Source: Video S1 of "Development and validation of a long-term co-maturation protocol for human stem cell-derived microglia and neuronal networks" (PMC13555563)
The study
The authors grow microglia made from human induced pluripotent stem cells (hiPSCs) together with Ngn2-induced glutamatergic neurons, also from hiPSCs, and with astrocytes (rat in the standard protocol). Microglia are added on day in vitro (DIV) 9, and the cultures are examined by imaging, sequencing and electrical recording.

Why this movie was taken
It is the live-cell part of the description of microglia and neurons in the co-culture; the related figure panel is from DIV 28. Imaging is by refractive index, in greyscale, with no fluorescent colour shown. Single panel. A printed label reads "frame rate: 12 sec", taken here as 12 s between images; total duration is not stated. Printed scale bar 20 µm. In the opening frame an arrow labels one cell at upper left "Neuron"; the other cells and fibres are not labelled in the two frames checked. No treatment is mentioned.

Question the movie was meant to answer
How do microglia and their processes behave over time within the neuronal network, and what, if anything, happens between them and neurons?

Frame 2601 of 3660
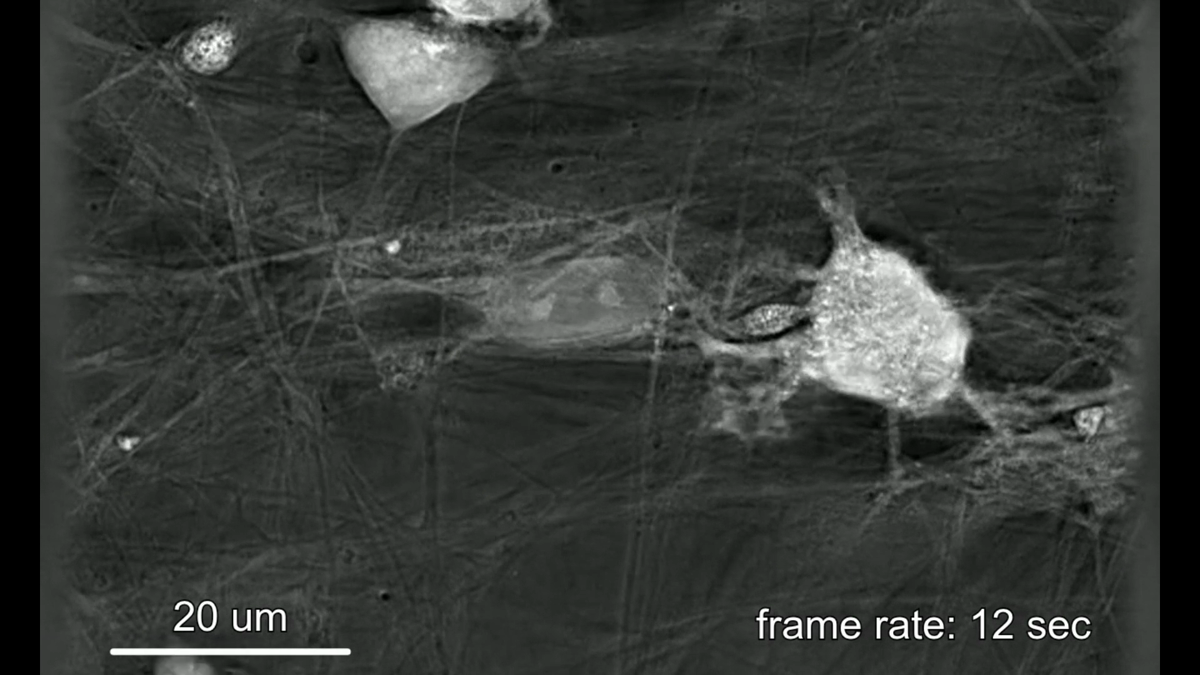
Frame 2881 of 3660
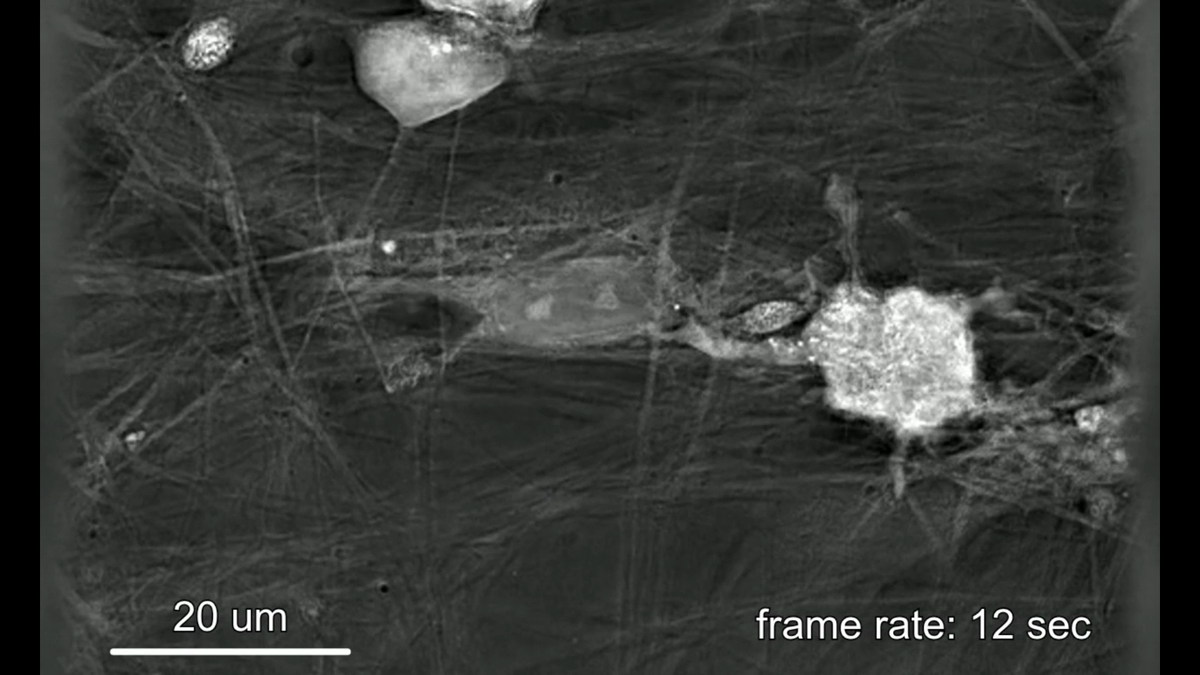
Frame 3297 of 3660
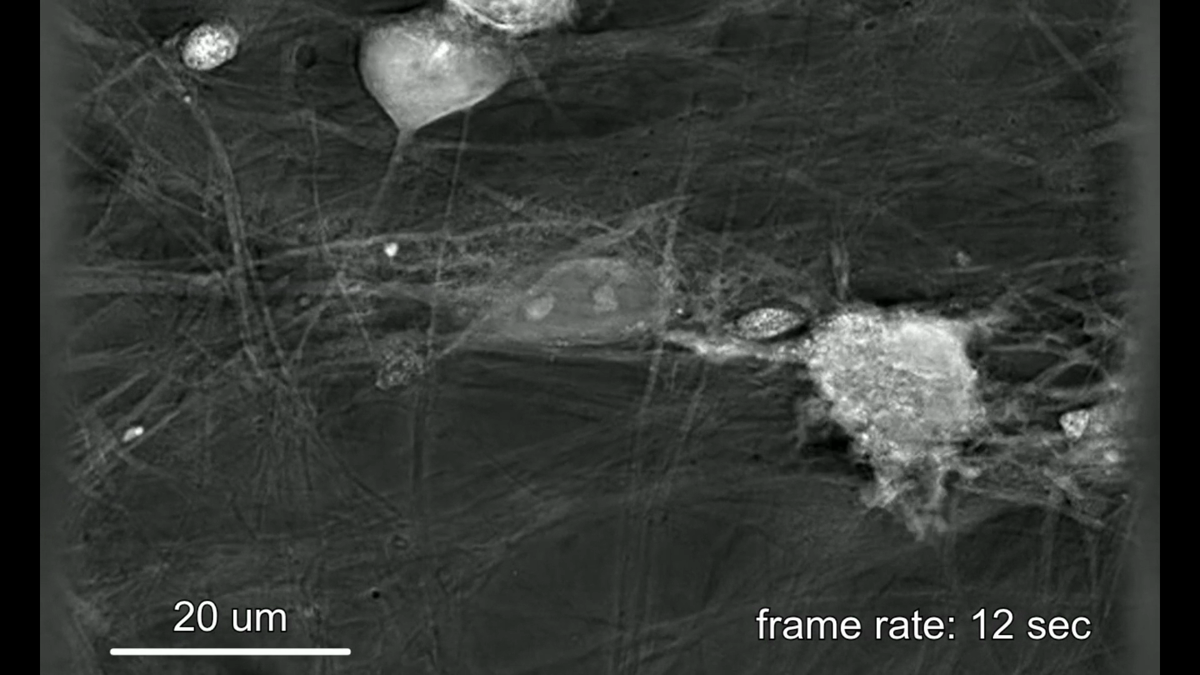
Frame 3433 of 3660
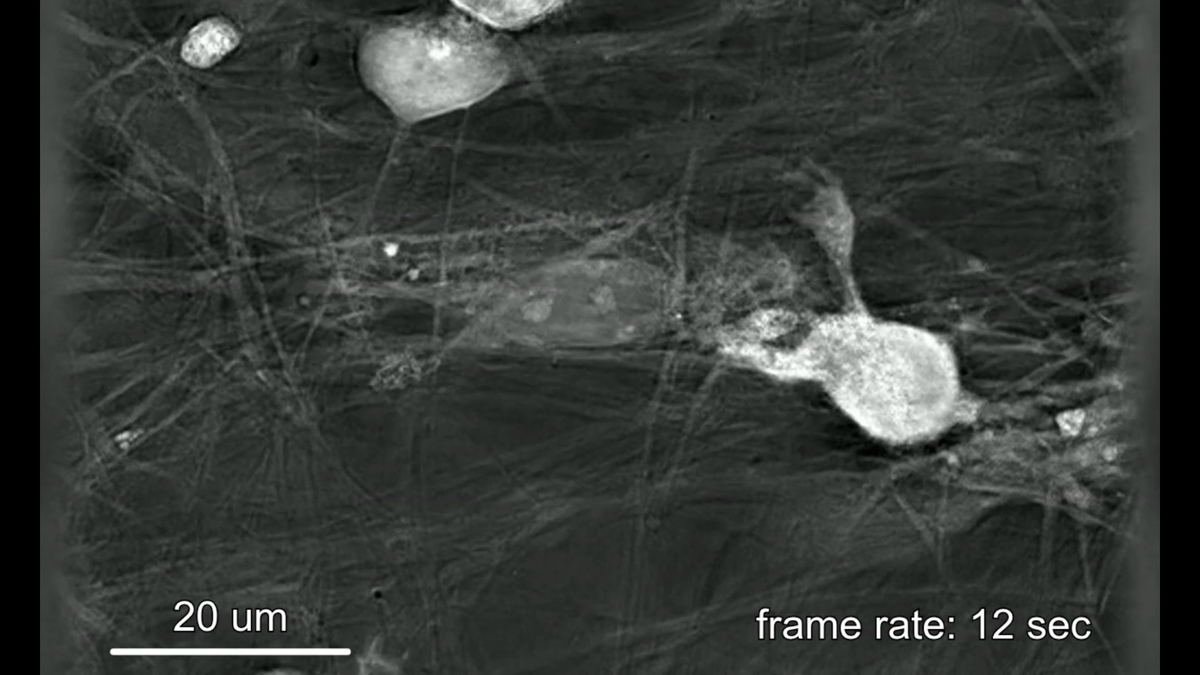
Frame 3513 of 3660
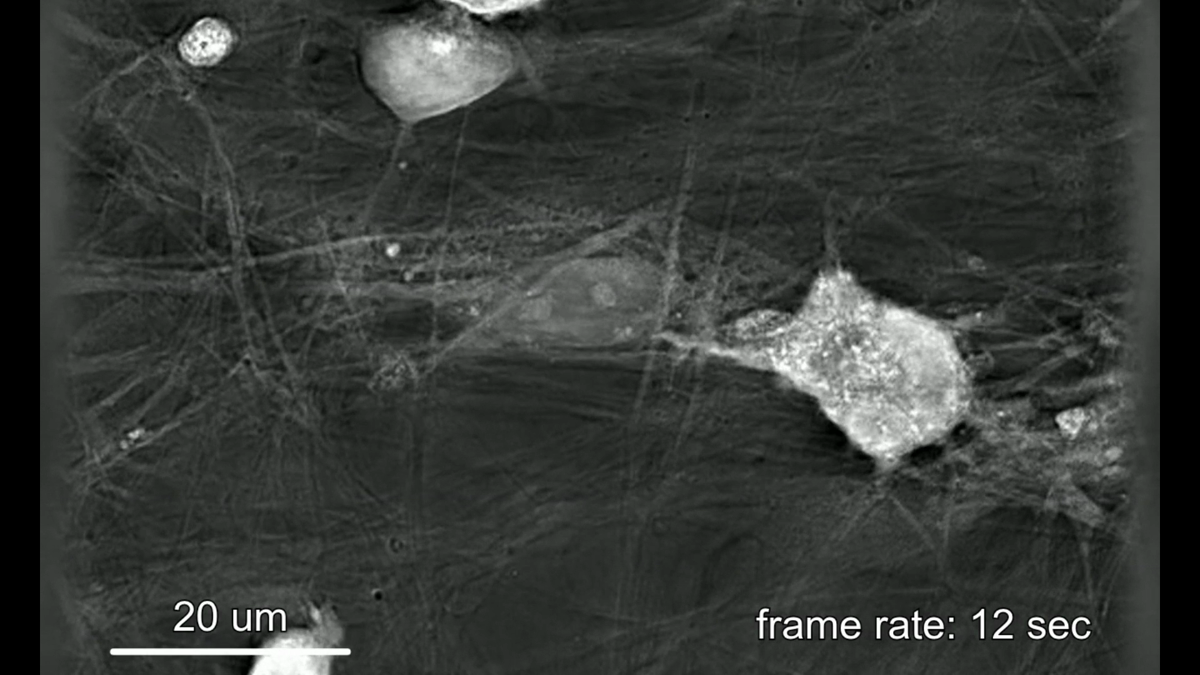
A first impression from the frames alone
Microglial cytoplasm may alternate between two opposite sides at roughly regular intervals. In the last quarter the cell swells, frays or fills on the lower-bundle side near frames 2716, 3030, 3297 and 3600. It fills the astrocyte side in between, near 2821-2881, 3134, 3433-3448 and 3657. At about 75 min for the whole file, lower-side episodes recur roughly every 5-7 min. Surveillance is usually described as irregular exploration. An alternating, near-periodic pattern would suggest a cell-scale oscillator: competition between protrusions for actin, membrane tension or Rho/Rac activity, or slow calcium cycles. Caveats: only a few cycles, a contact-sheet spacing that could create apparent regularity, one late image (3625) with both sides filled, and an upper arm that sometimes fills with the astrocyte side.

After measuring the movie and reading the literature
Microglia sides partly oppose late, without proven rhythm
Late in the movie one human microglia bulged four times on its lower side, and the opposite side tended to be emptier when it did, but the swaps were not shown to keep a rhythm and were absent from most of the earlier recording.

What could not be tested comes first: there is one microglial cell and one movie, so repetition is untested, and no actin, calcium or GTPase signal, so cause is untested.

Microglia constantly extend and withdraw processes. The first reader proposed that late in this movie the cell fills its lower, fibre-bundle side and its astrocyte side in turn, near-periodically. The episodes exist: four lower bursts peak at 2724, 3060, 3326 and 3599, with intervals 336, 266 and 273 file frames, perhaps 5-8 min. A fixed lower box detects only the last two.

Alternation is partly supported, more than I first said. Sectors centred on the soma gave r=0.00, and -0.17 to +0.20 over six settings, but they missed thick lobes. Two boxes fixed to the substrate give late r=-0.52, p=0.014, unchanged without duplicates. Removing soma position leaves -0.29, p=0.075, so sway explains part. From frame 500 on, r=-0.24, p=0.024 with position removed, yet frames 500-2594 alone give about zero. The astrocyte side is low at 3 of 4 lower peaks and high at 5 of 6 named astrocyte frames. Its peaks fall 2, 1 and 1 between lower peaks, and both sides are full near the end.

Periodicity is not confirmed. Lower reach has p=0.005 and lower area 0.068; the left side has no peak. Allowance for choosing the stretch gives 0.087 and 0.46. The lower box has p=0.086 late, 0.71 with position removed, but 0.018-0.028 from frame 500 on; the late astrocyte box has no period. The lag is consistent, so a brief one-sided recurrence stays possible. A sinusoid carrying 70% of variance would almost surely be found; one carrying 25% only a third of the time.

The source paper reports continuous, rapid process movement; Fig 6D shows 48 s of one process, and the supplementary captions describe no other view of this experiment. Fibroblasts have two-ended cycles of about 5-8 min, and dynamic iPSC microglia are known. What remains new is only a tentative late trade-off in this cell. I conclude irregular motility with sway and perhaps some opposition (about 72%), over a one-sided recurrence (about 18%) or a two-sided oscillator (about 6%). Many cells, hours at 12 s, unblended images and pre-specified boxes would decide.

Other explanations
(1) A transient one-sided recurrence of the lower protrusion, about 270-300 frames: about 18%. For: consistent lag; reach p=0.005; 500-end box p=0.018-0.028. Against: 4 events and 3 intervals, stretch chosen after the fact, window-corrected p 0.087-0.46, late box p=0.71 with soma position removed.
(2) A two-sided near-periodic oscillator, as first proposed: about 6%. For: late opposition r=-0.52, p=0.014. Against: no astrocyte-side period in the late boxes, 2/1/1 rather than strict alternation, both sides full near 3599-3657, absent 500-2594. Mechanism wholly untested.
(3) Sampling, drift or duplicate frames: about 4%. Against: persists after registration and removal of near-duplicates; a part from blended frames or display cannot be excluded.

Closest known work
PMC9395190 (opened by passages), nearest for the rhythm: fibroblasts in 3D matrix have contraction-extension cycles at two ends, about 5-8 min, in phase in non-migrating and phase-shifted in migrating cells. Same: two ends, minutes scale. Differs: fibroblasts, matrix displacement, several cells.
PMC9308778 (opened by passages), nearest for the cell: iPSC microglia with motor neurons, 1 h at about 2 images/min, very dynamic ramifications. Differs: no rhythm in the passages read.
PMC12782555 (opened): reactive mouse myeloid cells wobble between neuronal somas. Differs: disease slices, soma movement.
PMC3310873 (opened): alternating pseudopods in Dictyostelium, excitable cortex with global inhibition. Differs: amoeba, seconds scale.
PMC13538037 (opened): neurite oscillation from somatic actin waves, about 25 min. Differs: neurons.
PMC7380942 and PMC4900667: search result only.
Left as new: only a tentative late opposition between two sides of one iPSC microglia.

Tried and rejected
My first conclusion of no opposition: withdrawn, because the soma mask swallowed thick astrocyte-side lobes and boxes independent of it give late r=-0.52. Whole-movie lower ACF p=0.000 at lag 259: coincides with early probable mask leaks; p=0.115 from frame 500 in the cell-centred measure. Whole-movie fixed-sector lower-up r=-0.58: another pair, absent when cell-centred (-0.09 late, -0.05 from 500). Late left-right r=-0.26, p=0.016: one of seven pairs, not the claim. Left peak p=0.038 at lag 504: only at one of six settings. Exact timing from duplicate frames: not achieved.

